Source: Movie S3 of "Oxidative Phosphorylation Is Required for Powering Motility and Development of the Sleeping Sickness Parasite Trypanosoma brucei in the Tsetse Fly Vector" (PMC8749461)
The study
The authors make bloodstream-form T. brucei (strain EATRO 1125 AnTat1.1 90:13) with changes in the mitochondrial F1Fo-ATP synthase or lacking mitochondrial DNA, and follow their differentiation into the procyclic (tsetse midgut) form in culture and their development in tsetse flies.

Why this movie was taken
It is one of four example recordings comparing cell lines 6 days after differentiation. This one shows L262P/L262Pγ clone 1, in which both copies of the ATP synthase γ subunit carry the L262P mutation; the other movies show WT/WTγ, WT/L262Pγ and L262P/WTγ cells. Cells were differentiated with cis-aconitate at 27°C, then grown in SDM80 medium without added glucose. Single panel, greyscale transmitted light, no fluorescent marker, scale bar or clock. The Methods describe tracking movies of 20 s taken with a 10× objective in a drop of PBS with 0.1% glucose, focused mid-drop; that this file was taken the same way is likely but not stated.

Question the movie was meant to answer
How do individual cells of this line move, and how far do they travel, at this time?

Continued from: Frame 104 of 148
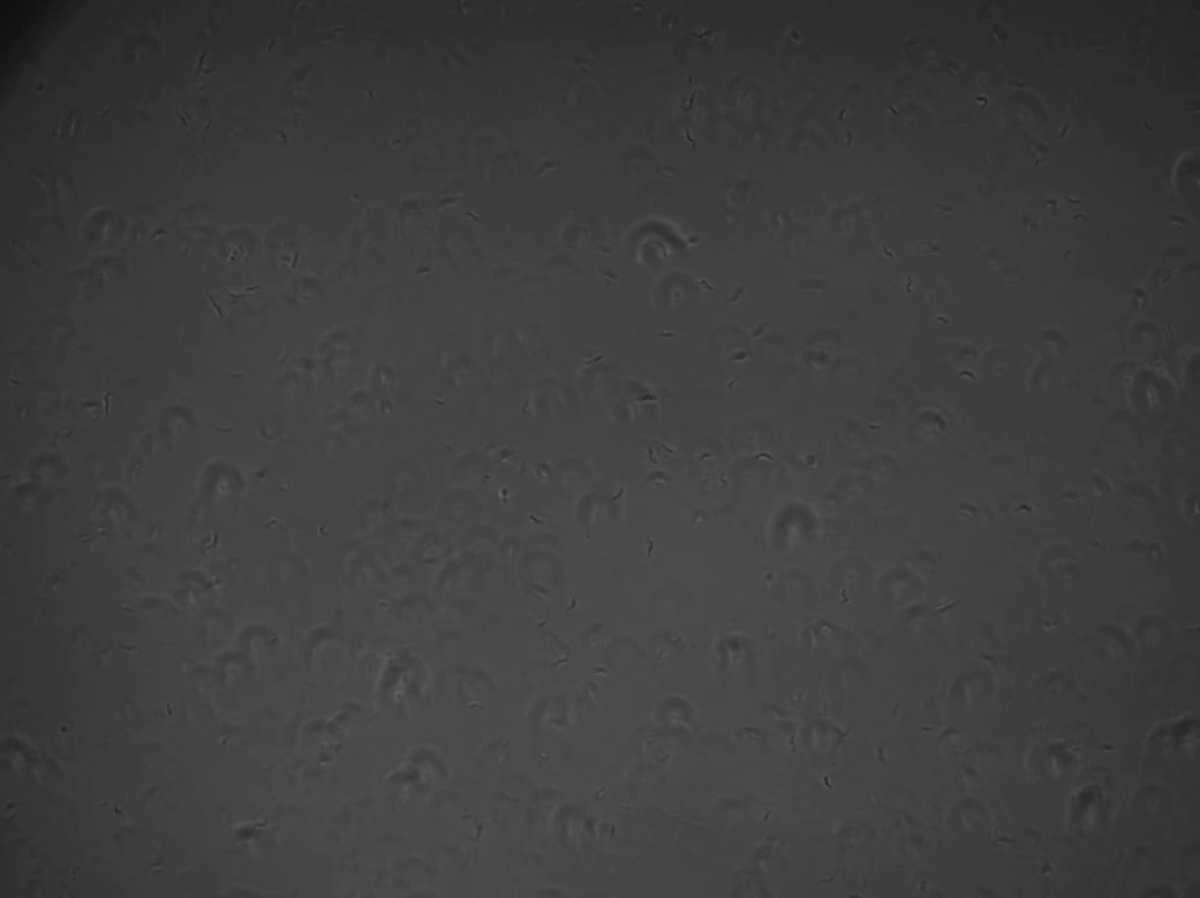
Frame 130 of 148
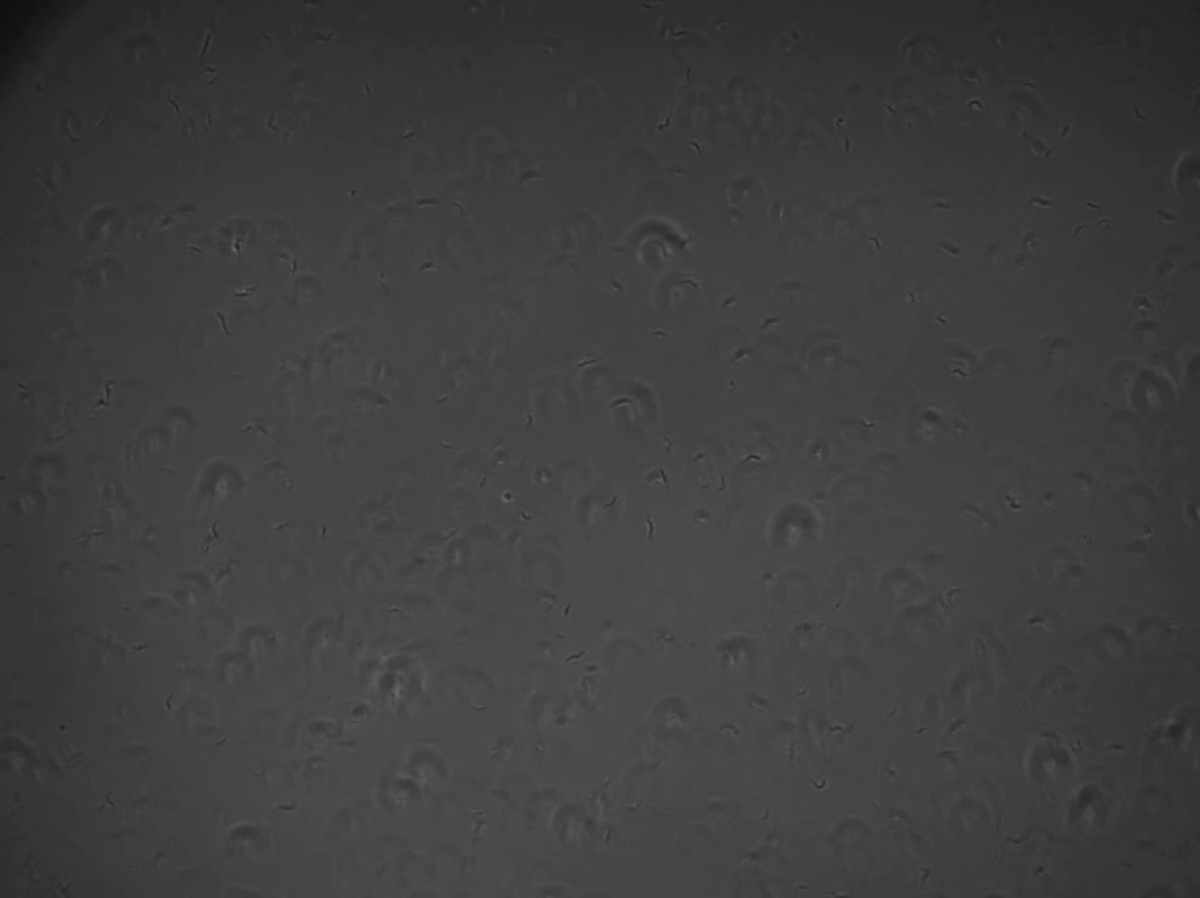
The mutant cells are still swimming late in the recording, at an undiminished pace. Over about 3.5 s more, on the assumed timing, the typical followed cell gains about half a body length, and one in ten gains a full length or more. The straight cell in open fluid continues on the same heading by about another length at an even rate. Its neighbour slows and now shifts only slightly, still flexing.

In the loose group, the slender cell that had arrived earlier swims on toward the blurred third cell and now overlaps it. The compact, quickly changing shape there is this swimmer bending across its neighbour, so it need not be a dividing cell; the differing sharpness suggests that the two lie at different depths. The other member of the pair stays nearby, becoming fainter as it bends.

A further cell has gone from slightly bent to deeply hooked, and its hook opens and closes around the same spot, so some axonemes bend strongly with little net thrust. A wave reversal, weak beat or hold on the glass could each do this. Persistent travel argues against ATP exhaustion in most cells, at least over these seconds.

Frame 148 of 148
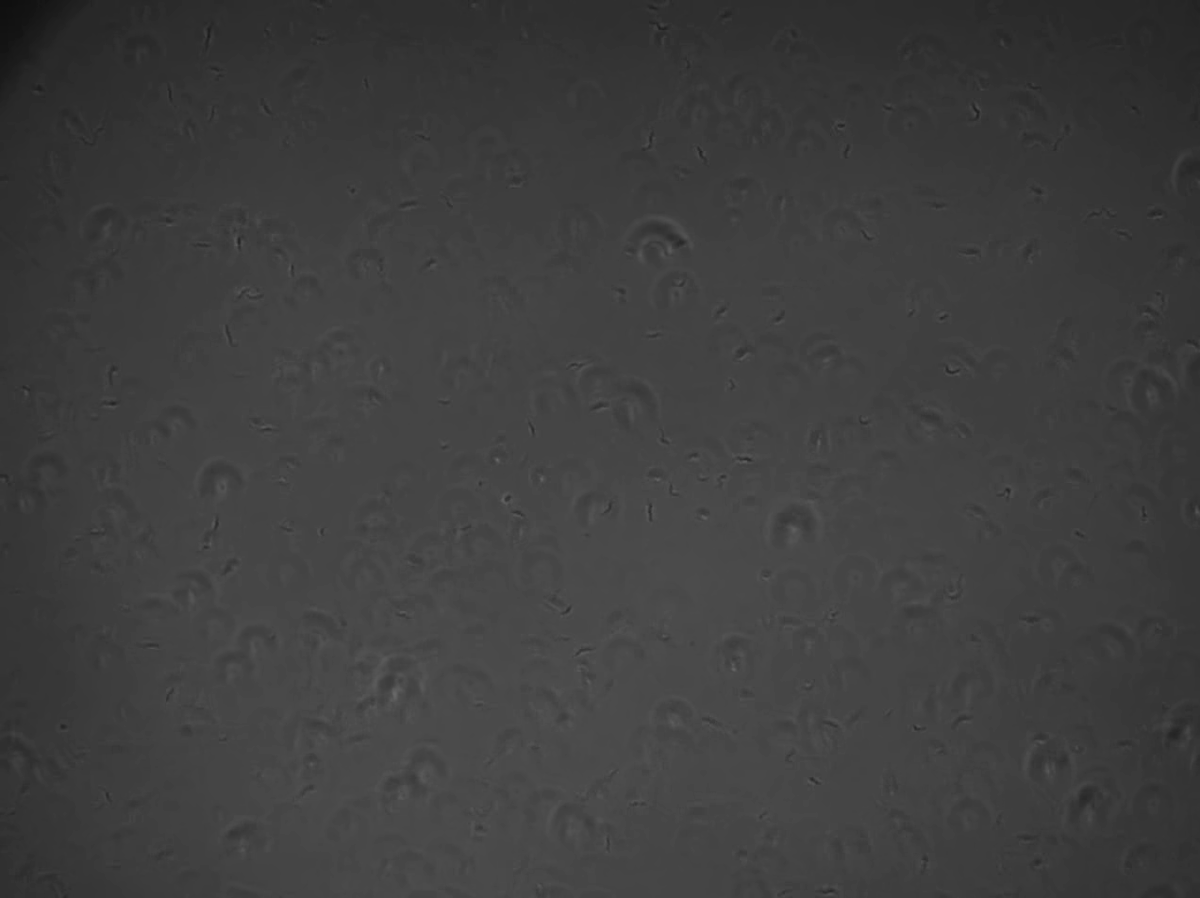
The mutant cells are still swimming as the recording ends. Over about 2.4 s on the assumed timing, the typical followed cell gains about a third of a body length, the same rate as before, so most flagella have kept their thrust. The nearly straight cell in open fluid advances along its axis by a little over half a length and shows no sign of stopping. The slender swimmer that had overlapped a blurred cell has passed beyond it and emerged on the far side, moving nearly a full length; this confirms two cells crossing, probably at different depths, not one dividing.

A deeply hooked cell has opened with little displacement, and a compact, ring-like one is now extended, so some cells still reshape the body without going far. Two separate cells now meet at one end and hold that arrangement over the last frames. This is probably contact or overlap, not division, because they began apart.

Flagellar ATP supply therefore persists with only L262Pγ, by an unknown route. The cells combine slow, steady swimming with local bending, and the wild-type and single-mutant lines are needed to judge whether the pace is altered at all.

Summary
T. brucei* swims when ATP-driven dyneins bend the attached flagellum and twist the body; without inertia, only sustained, well-directed waves give progress. Times assume 148 frames span 20 s, and lengths assume bodies near 20 µm. In frames 1–4 (about 0.4 s), many cells carrying only L262Pγ changed shape, in a time too short for visible travel. From frame 4 to 148, cells followed frame by frame mostly swam slowly forward: the typical gain was about 0.4–0.5 body length in each 3–4 s interval (about 2.5 µm/s), with no decline. At frame 148 they were still swimming, so ATP supply to the flagella lasted, whether from glycolysis, substrate-level phosphorylation or residual ATP synthase activity.

Most cells that advanced moved close to their own long axis and kept one heading, in many directions with no common drift. A minority stayed in place, some bending strongly. One cell paused and reoriented between about frames 47 and 72, then resumed swimming. Another swam onto a blurred cell by frame 130 and beyond it by frame 148.

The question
Largely answered for cells that stay in focus. Of 59 objects followed through essentially the whole movie, 33 moved at least two body lengths net, 17 at least three, and the farthest more than eight, roughly 8 µm/s; 7 moved less than half a length. Small gains add up because headings persist. Paths through depth, fast cells lost from focus and true speeds remain unresolved.

L262Pγ did not abolish directed swimming. Followed the same way, over an assumed half of each recording, the median net travel was about 1.2 body lengths here, 1.5 in WT/WTγ, 1.3 in WT/L262Pγ and 1.0 in L262P/WTγ. The ranges overlap widely. With one movie per line, unknown frame rates and different cell densities, these differences cannot be attributed to the mutation. The speeds are modest but near the most probable 4.2 µm/s reported for procyclic cells in three dimensions (PMC3358310).

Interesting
1. The mutant cells keep a persistent course: movement directions in successive 3–4 s blocks were nearly aligned, with reversals in only about 2% of comparisons. Flagella therefore probably sustain ordered waves without normally coupled ATP synthase. Glucose in the drop may hide a defect. Confidence is moderate; repeating the tracking with proline as the only fuel, with and without a glycolysis inhibitor, would test it.

2. Slow net travel accompanied by strong bending reflects a mixed population of swimmers and near-stationary cells, and single cells can switch, as the pausing cell shows. The pause may be a brief wave reversal. Confidence is low because several beats may pass between frames; high-speed imaging would show wave direction, and a single-cell ATP sensor would show whether pauses follow ATP.

3. The blurred object in the kymograph darkens about every 30–40 frames (4–5 s) while moving only about half a body length away from a fixed blurred neighbour. It is probably a living cell out of focus, rolling or rocking, perhaps held at the glass, but undersampled beating or the overlap of the two could look similar. Confidence is low; focusing on the chamber surfaces and using non-adhesive coating would test it.

